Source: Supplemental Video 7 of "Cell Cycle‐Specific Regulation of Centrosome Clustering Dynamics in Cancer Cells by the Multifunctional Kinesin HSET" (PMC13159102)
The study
The authors ask how HSET, a microtubule motor, acts on centrosomes and on CDK5RAP2, a protein of the pericentriolar material (PCM), using purified proteins, simulations and cultured human cells.

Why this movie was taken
It belongs to tests in U2OS cells that strongly overexpress CDK5RAP2, used to produce PCM foci outside mitosis. CDK5RAP2 carries mNeonGreen and FKBP (green; the paper calls the green bodies CDK5RAP2-PCM foci). Microtubules are labelled with SiR-tubulin (red). Cells were chilled for 1 h to depolymerise microtubules, then imaged live by confocal microscopy (63x objective, z-stacks). The matching figure says the cells also express mCherry-FRB-HSET and received rapamycin, which links FKBP to FRB and so CDK5RAP2 to HSET; the video caption mentions neither, so this is likely but not certain. HSET is not described as a displayed channel. Single panel; no clock or scale bar is visible in the frames seen, and frame interval and duration are not known.

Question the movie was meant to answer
How do the CDK5RAP2 foci and the microtubules behave over time after cold treatment, and do the foci change in number, size or position?

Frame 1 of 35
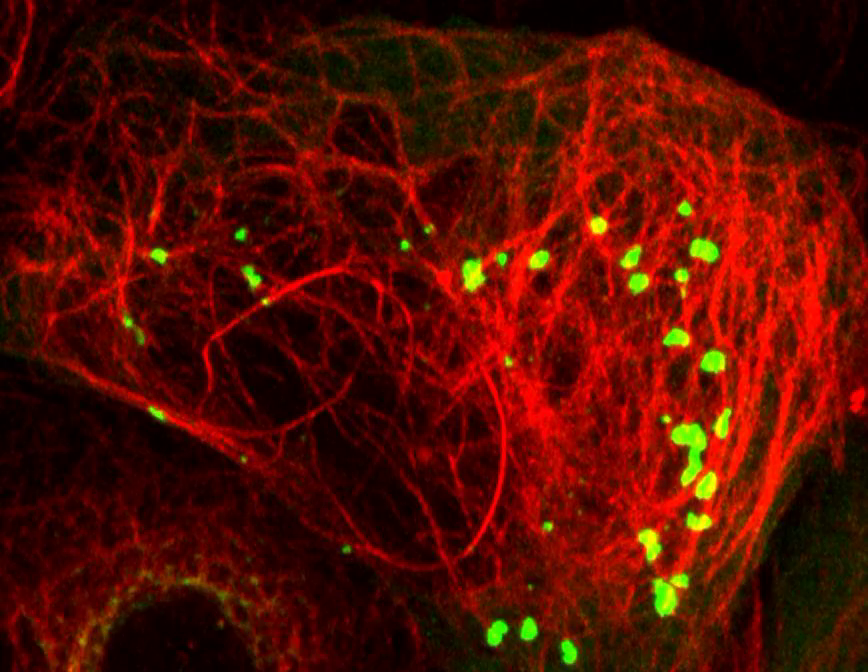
This U2OS cell has been driven to build PCM-like bodies outside mitosis. CDK5RAP2 normally sits in the pericentriolar material, where it helps recruit and activate γ-tubulin complexes that nucleate microtubules. Overexpressed, it assembles into many foci, most probably without centrioles. HSET is a minus-end-directed kinesin-14 that crosslinks and slides microtubules; if rapamycin has tethered it to CDK5RAP2, as is likely here, each focus would carry motors able to pull it toward minus ends, including those held at neighbouring foci. Chilling strips away most microtubules, so rewarming tests whether regrowing filaments move foci together and merge them.

The network is already extensive in this first frame, so either regrowth is well under way or stable microtubules survived the cold. SiR-tubulin, a taxane-based probe, could favour both. Long, curved bundles cross a sparser central oval, while dense, roughly parallel arrays fill one side of the cell. A dispersed pool of CDK5RAP2 fills the cytoplasm but is excluded from that oval, which is therefore probably the nucleus. About thirty CDK5RAP2 foci are dispersed rather than gathered at one centrosome. The largest lie beside the dense array, some touching in lobed chains that suggest clustering or incomplete fusion, and smaller ones dot the sparser side. Many overlap microtubules, but few sit at clear asters, so attachment and nucleation remain unproven.

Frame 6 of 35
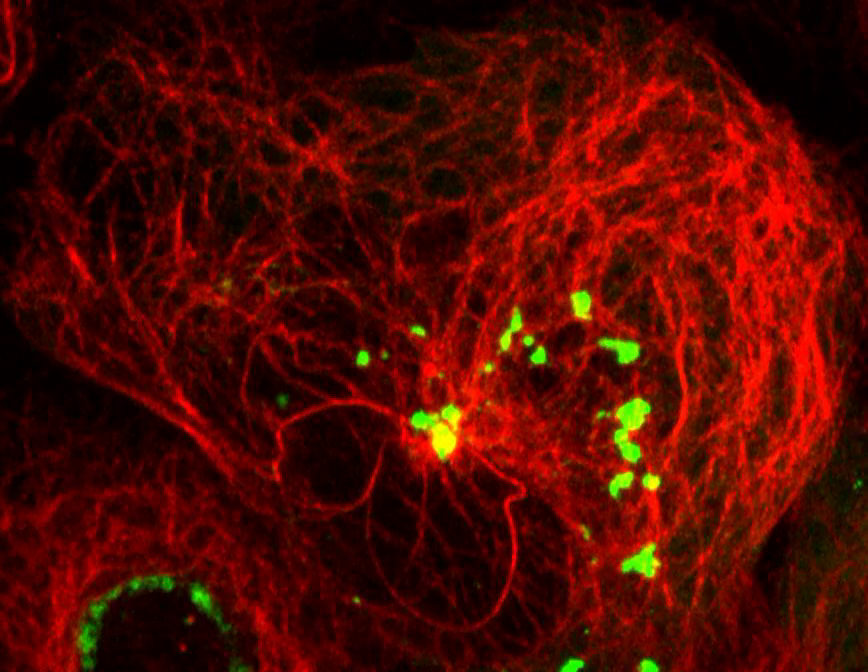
The foci are being gathered inward, and one group now sits at the centre of a microtubule aster. A large focus moved first toward the middle of the cell, others followed, and by frame 6 they touch as a lobed cluster where filaments converge.

Along the dense array, foci also shift inward and pair up, leaving fewer, often larger or elongated bodies. Their lobes suggest adhesion with slow or incomplete fusion. A few near the lower edge leave the view, so not all of the drop in number is merging.

CDK5RAP2 outside the foci redistributes too. The dispersed pool in the peripheral cytoplasm falls by about half. In a neighbouring cell, net-like puncta around the nucleus draw in and brighten as a tight rim, so fading of the label alone cannot explain the change; dispersed protein is probably being carried inward along microtubules.

HSET tethered to CDK5RAP2 would probably do all this by walking toward minus ends, including those held at neighbouring foci, though dynein could contribute, and an endogenous centrosome may mark the meeting point. The long bundles persist but kink near the cluster, as if under load, while the peripheral array bends into arcs. This looks like remodelling of an existing network more than fresh regrowth.

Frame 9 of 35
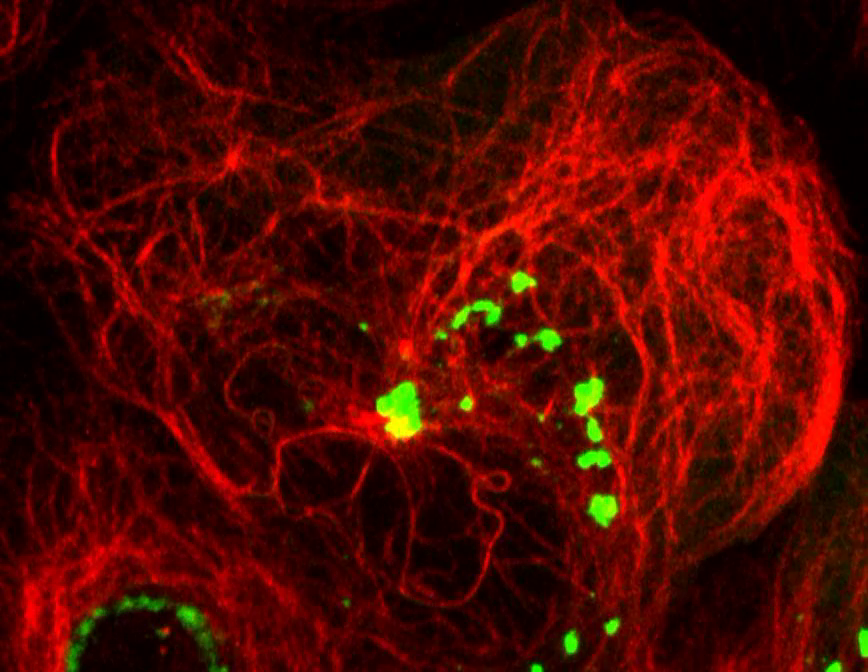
The central foci now act as one pole. The cluster compacts into a single, still lobed mass as nearby small foci close in on it and some apparently join, and microtubules still radiate from it, one side overlapping tubulin most strongly. That fits motor-bound CDK5RAP2 crowding where minus ends are held, though polarity is not shown.

The rest of the system is not simply converging. The column of foci beside the dense array shortens along its length but shifts together with the central mass, leaving the gap between them almost unchanged, so part of the earlier inward drift was probably movement of the whole cell interior. Contacts also go both ways: two foci meet and draw together into a shorter pair, while an elongated body thins into two. This suggests cohesive foci under opposing pulls rather than freely fusing droplets. Foci near the lower edge come back into fuller view, so counts there remain unreliable.

The kinked bundle coils into a loop, consistent with compression or sliding against a held end, while the peripheral array consolidates along the cell margin.

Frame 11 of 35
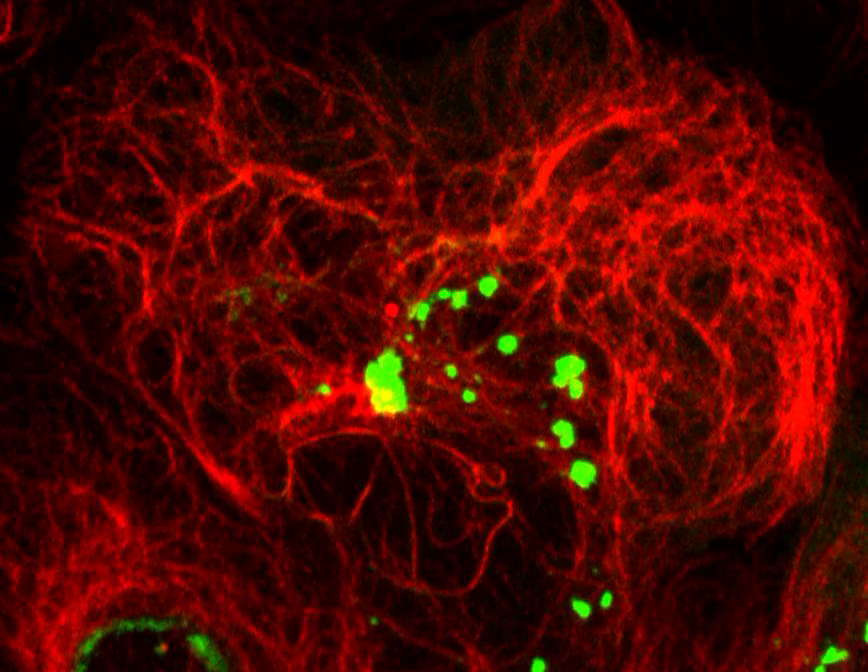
The foci are now moving toward the central pole individually. A pair between the pole and the column comes apart: the small partner appears to stretch out and run ahead toward the central mass, while the larger one follows more slowly and rounds up. Above them, the curved chain breaks into separate foci that file toward the pole. Size does not set the speed in general: chain foci of different sizes close by similar amounts, and another small focus drops back from the mass before recovering. The lead of the small partner may therefore mean that a single pull dominated it, more than that it met less drag.

In the column, a small focus presses against its large neighbour, and a bilobed body folds into a C and then compacts, again suggesting cohesion without full fusion.

The central mass shifts away from the looped bundles, which hardly move, so whole-cell drift cannot explain all of its motion. Microtubules on its other flank thicken into a band, and a small focus approaches along it, consistent with bundling and minus-end transport by HSET or dynein. Faint CDK5RAP2 also collects along filaments just beyond the chain. The peripheral array turns from aligned bundles into a curved mesh, still dense at the margin.

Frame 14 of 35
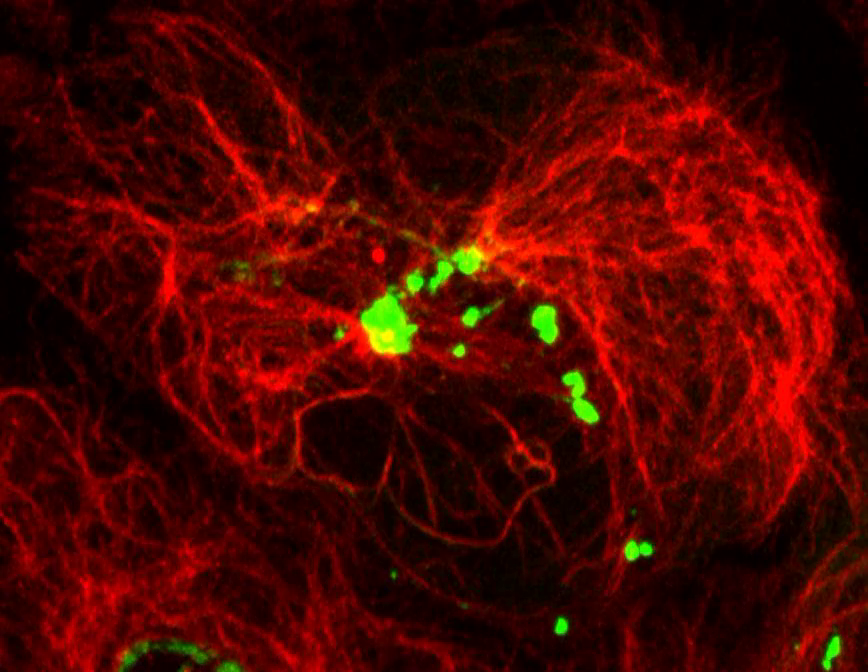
A second microtubule pole has formed, so describing a single central pole is no longer adequate. Faint CDK5RAP2 gathers first: strands and puncta lining filaments at the edge of the peripheral array condense to a bright tip by frame 12, and the uppermost focus in the chain then joins it. By frame 13 the array's curved mesh has drawn into a fan converging there, while the central mass holds a fan on its opposite side. The pole therefore probably grows partly from filament-bound CDK5RAP2 swept toward converging ends, besides the capture of a preformed focus.

The chain between the poles shortens by roughly a quarter and its gaps narrow. HSET tethered to the foci, walking toward minus ends held at the other pole, would both focus each fan and pull the poles together; dynein could contribute, and polarity remains unseen.

One small focus docks on the central mass and stays as a bump. Another grows a tail toward the array as its body nears the mass, suggesting deformable material under opposing pulls.

In the column, the upper group compacts into a smoother two-lobed body and moves slightly closer to the mass. The lower two meet end to end without closing in. The doublet near the lower edge also comes into contact, so local pairing continues away from either pole.

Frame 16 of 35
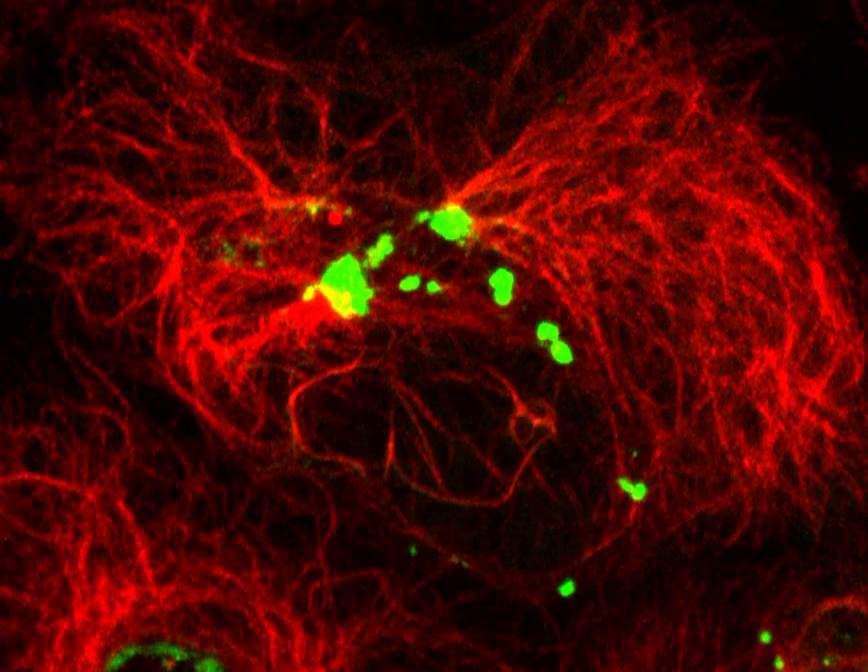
The two poles stop approaching and now share out the foci between them. The chain that linked them splits: its lower foci gather into an elongated doublet near the central mass, while at least one upper focus closes on the second pole, which becomes larger and more compact, probably by absorbing material. The poles end slightly farther apart, so the pull together inferred earlier was not sustained. Each may now be drawn toward its own microtubule array.

Both arrays sharpen. Tubulin builds into a dense wedge against the central mass, where a small focus moves in along the filaments, while the opposite fan straightens toward its pole and the marginal bundle loosens. Motor-bound CDK5RAP2 gathering minus ends could do this, though new nucleation would also fit.

The tailed focus retracts its tail and nears the mass, as expected of cohesive material released from one pull. In the column, a hooked body compacts but stays distinct from its partner. The doublet near the lower edge briefly looks single, then two-lobed again, arguing against completed fusion.

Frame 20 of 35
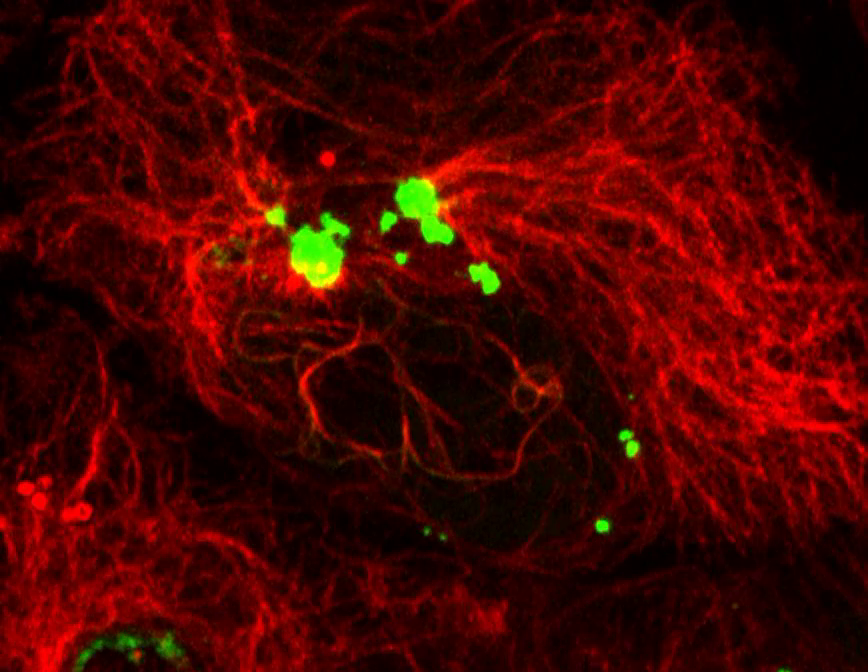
The second pole now captures the column beside the peripheral array. The column's upper focus closes on it until they touch, and the lower pair follows while compacting. These bodies remain lobed, so contact precedes any fusion.

The poles appear to compete. A small focus between them first nears the central mass, then reverses and approaches the second pole. If tethered HSET is the motor, a focus could switch between microtubules anchored at opposite poles; dynein remains possible. The poles separate briefly, then draw back to about their starting spacing or slightly closer, without sustained separation.

Beyond the central mass, faint CDK5RAP2 puncta condense into one focus where microtubules converge, making a small third aster that drifts closer to the mass. Meanwhile the mass incorporates a small focus from its flank and carries the former chain doublet as a protrusion. Its dense tubulin wedge shrinks to a short fringe, while the second pole's straight bundle splays into a broader fan. Filaments therefore keep rearranging around the poles, whereas the looped bundles persist and have become lined with CDK5RAP2.

Dispersed CDK5RAP2 changes compartment. The cytoplasmic pool is now so depleted that the oval under the loops, dark at first, is as bright as the cytoplasm, as expected if it is the nucleus and some CDK5RAP2 enters it. HSET carries a nuclear localization signal (PMC6534603), so it could bring tethered CDK5RAP2 in. Near the lower edge, the doublet merges visually but resolves again.

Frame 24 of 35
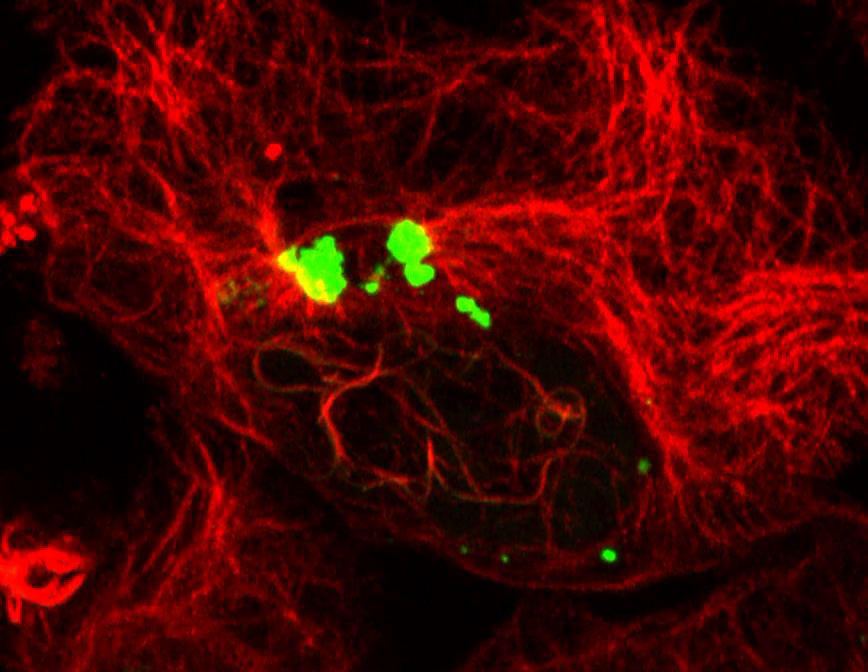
The third aster's CDK5RAP2 focus now docks on the central mass, bringing two microtubule-focusing sites together. The focus tapers as it closes the gap, and filaments still converge on its tip after contact. This is what minus-end clustering by tethered HSET would produce, although dynein could contribute.

The two main poles also draw about a fifth closer, centre to centre. The mass folds in its protruding doublet, while the second pole takes up a small focus beside it. Another small focus lingers between them, nearer the mass but trailing faint CDK5RAP2 toward the second pole, probably under opposing pulls. The column pair stretches into a rod pointing at the second pole without getting closer. The second pole's fan gathers into a thicker bundle.

Weak CDK5RAP2 keeps lining the looped bundles, at an unchanged level for their tubulin, after building up steadily since about frame 6. It fades from the second pole's fan and is almost absent from brighter peripheral microtubules, so this is selective binding, not spill-over of the tubulin signal. Bound CDK5RAP2, perhaps with HSET, may crosslink and stabilise the loops. The oval around them is now clearly brighter than the cytoplasm. The lower doublet reads as one focus, then dims, so fusion there stays unproven.

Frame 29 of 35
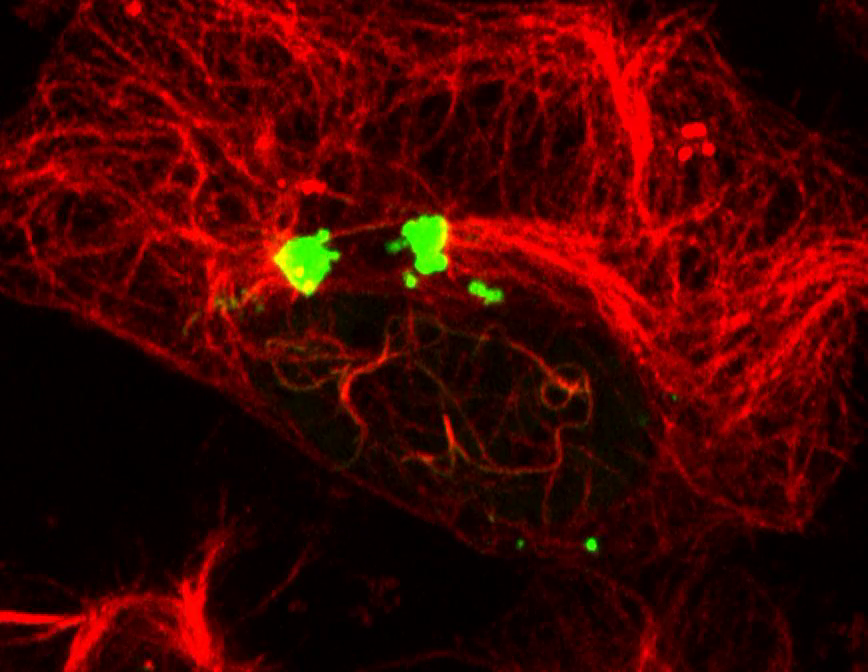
The two poles exchange CDK5RAP2 and then pull apart. The small focus that had lingered nearer the central mass crosses to the second pole and settles beside it, still distinct. An arm then stretches from the mass toward that pole. It soon leaves the mass, and a fainter bump appears on the second pole's facing side, so deformable material was probably drawn across.

The earlier approach of the poles therefore does not last: they end about a quarter farther apart, with most of the separation late. The second pole's fan has become a thick bundle joining the peripheral array, and the mass tapers toward its own filaments on the opposite side. Opposing pulls by tethered HSET or dynein could outweigh attraction between the poles. The column pair turns and trails closer to the second pole.

A neighbouring cell retracts, its thin strands vanishing as this cell's margin straightens, so changing cell shape may also shift the poles. The looped bundles persist, though one loop folds flat.

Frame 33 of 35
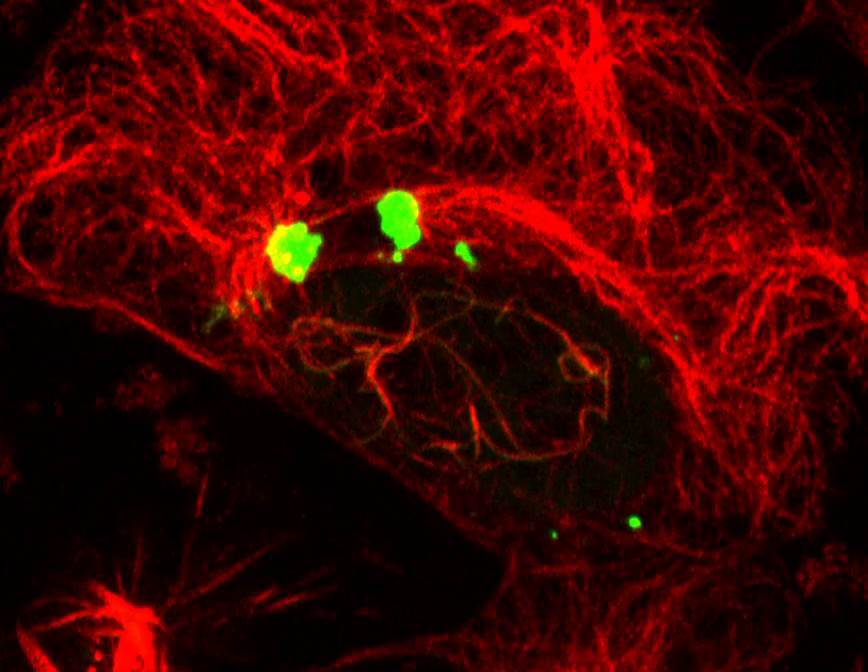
The two poles consolidate without merging. The central mass pulls in its protrusions, and the second pole's faint facing bump disappears, leaving a smoother two-lobed body, probably because cohesive CDK5RAP2 material relaxed once a pull weakened. The poles recover a little under half of their late separation, so that separation was another swing rather than a lasting split.

Both keep their own arrays. Straighter filaments converge on the mass's outer side, and the second pole's bundle now hugs the rim of the dim oval, probably the nucleus. The small focus beside the second pole stays distinct, while the column pair swivels and shortens without closing in, its temporary dimming perhaps axial movement.

The looped bundles shift together with the oval, opposite to the poles' sideways motion, so they are probably attached to the nucleus or lie inside it. This relative motion could reflect dynein-driven nuclear rotation, known in other cells, or reshaping as the cell's margin retracts.

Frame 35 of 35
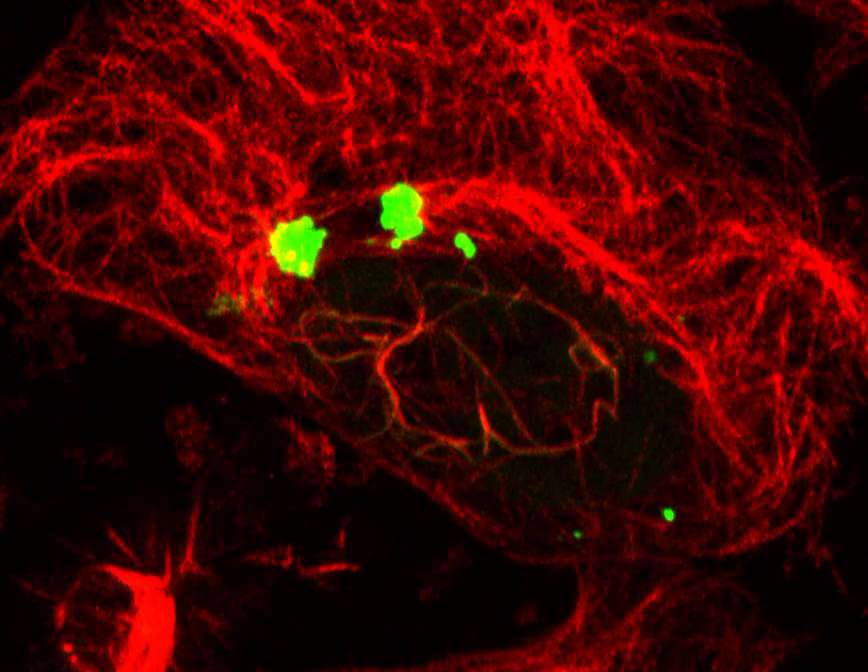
The system ends with two CDK5RAP2 poles that hold their spacing, each still coupled to its own microtubules. The second pole becomes lumpy again, so its earlier smoothing was not lasting relaxation, and CDK5RAP2 probably coheres without flowing freely. The small focus docks against it, still distinct, while the column pair becomes more clearly two-lobed but comes no closer.

The two foci near the lower edge shift away from the poles as the neighbouring cell's border draws back the same way and this cell's far margin rounds. They move farther than the looped bundles, so local reshaping or transport probably adds to nuclear movement.

The oval under the loops now holds more dispersed CDK5RAP2 than the cytoplasm, the reverse of the first frame. Its signal kept rising while the cytoplasm emptied, which fading of the label could not produce, so CDK5RAP2 has probably entered the nucleus.

Over the movie, about thirty scattered foci have become two large bodies and a few small ones, mostly by clustering with incomplete fusion. This fits HSET-driven gathering balanced by opposing microtubule pulls. In the paper's unchilled comparison cells, foci stay scattered without tethering, even when HSET is present, and collapse toward one main body when rapamycin links HSET to CDK5RAP2. That makes HSET the likelier driver here, although dynein may still help.

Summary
Overexpressed CDK5RAP2 builds cohesive PCM-like bodies that gather where microtubules converge, and the bodies and filaments reorganise each other. At frame 1, about thirty foci lie scattered through an already extensive network. By frame 6, foci meet at a central aster, which compacts by frame 9, while the dispersed CDK5RAP2 of the peripheral cytoplasm falls by half. Around frame 11, separate foci file toward the aster. By frames 12–14, faint filament-bound CDK5RAP2 and a captured focus make a second pole as the peripheral array narrows into a fan. From frames 16 to 24, the poles take up nearby foci, and a small third aster forms and docks on the central mass. Around frame 29, the poles exchange material and separate, then partly recover by frame 33. At frame 35, they remain apart, each with its own array, and the nucleus-like oval holds more dispersed CDK5RAP2 than the cytoplasm.

HSET tethered to CDK5RAP2 would probably drive the gathering by walking toward minus ends held at neighbouring foci. HSET binds CDK5RAP2 directly (PMC4802056) and clusters CDK5RAP2 assemblies in vitro (PMC12273628). Dynein could contribute, and neither motor nor filament polarity is visible. Real times are unknown because the movie has no clock.

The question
The movie answers this partly. Foci clearly fall in number: about thirty scattered bodies (frame 1) become a central cluster plus smaller foci (frame 11), two poles plus satellites (frame 16), and finally two large bodies with a few small ones (frame 35). The largest body grows until about frame 17, then loses about a quarter of its area. The summed focus area in view falls by about half, so the large bodies arise mainly by gathering; foci leaving the view, compaction and fading of the label make exact counts and amounts unreliable. Foci also shift from scattered positions to microtubule convergence points, with incomplete fusion, in keeping with the solid-like state reported for CDK5RAP2 at interphase centrosomes (PMC12148038). Microtubules turn from long bundles and a parallel array into fans focused on the poles (frames 13–29). Early recovery from cold is not shown, since frame 1 already has many filaments.

This movie has no control of its own, but the paper's unchilled cells offer one. With CDK5RAP2 alone, or with HSET but no rapamycin, foci stay scattered, and no body holds more than about 28% of the focus area. With rapamycin, one body holds about 85% after roughly 80 minutes. Those are single cells and were not chilled, so they make HSET the likely driver here without proving it. Ending with two poles instead of one is a difference this movie does not explain.

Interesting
1. CDK5RAP2 builds up on the looped bundles over the nucleus-like oval (rising from about frame 6 to 20, then steady), and these persist while other filaments rearrange. The oval itself fills with CDK5RAP2 as the cytoplasm empties (frames 13–35). CDK5RAP2 also lines filaments in the tethered comparison cell, with no clear lining in the untethered ones, but none of these nuclei brightens. HSET has a nuclear localization signal (PMC6534603), so tethered CDK5RAP2 may be carried in, and the loops may lie inside or on the nucleus. The measurements are clear; mechanism and location are guesses. Test with a nuclear envelope marker, HSET imaging, import inhibition and nocodazole.

2. The two poles exchange material and swing together and apart without merging (frames 14–35), which suggests balanced opposing pulls, though cell reshaping could contribute. I am confident of the motion, less so of its cause. Test by laser-cutting one array, inhibiting dynein or HSET, and marking centrioles to see whether either pole contains a centrosome.

3. In a neighbouring cell, net-like CDK5RAP2 around a dark oval draws in and brightens as a tight rim over frames 1–6, instead of forming obvious large foci. The rim lasts until about frame 22 and is lost as that cell changes shape. It may lie on the nuclear envelope or adjacent Golgi, and the same inward transport may act there. The condensation is clear; its identity is a guess. Test with lamin, Golgi and AKAP450 staining across expression levels.

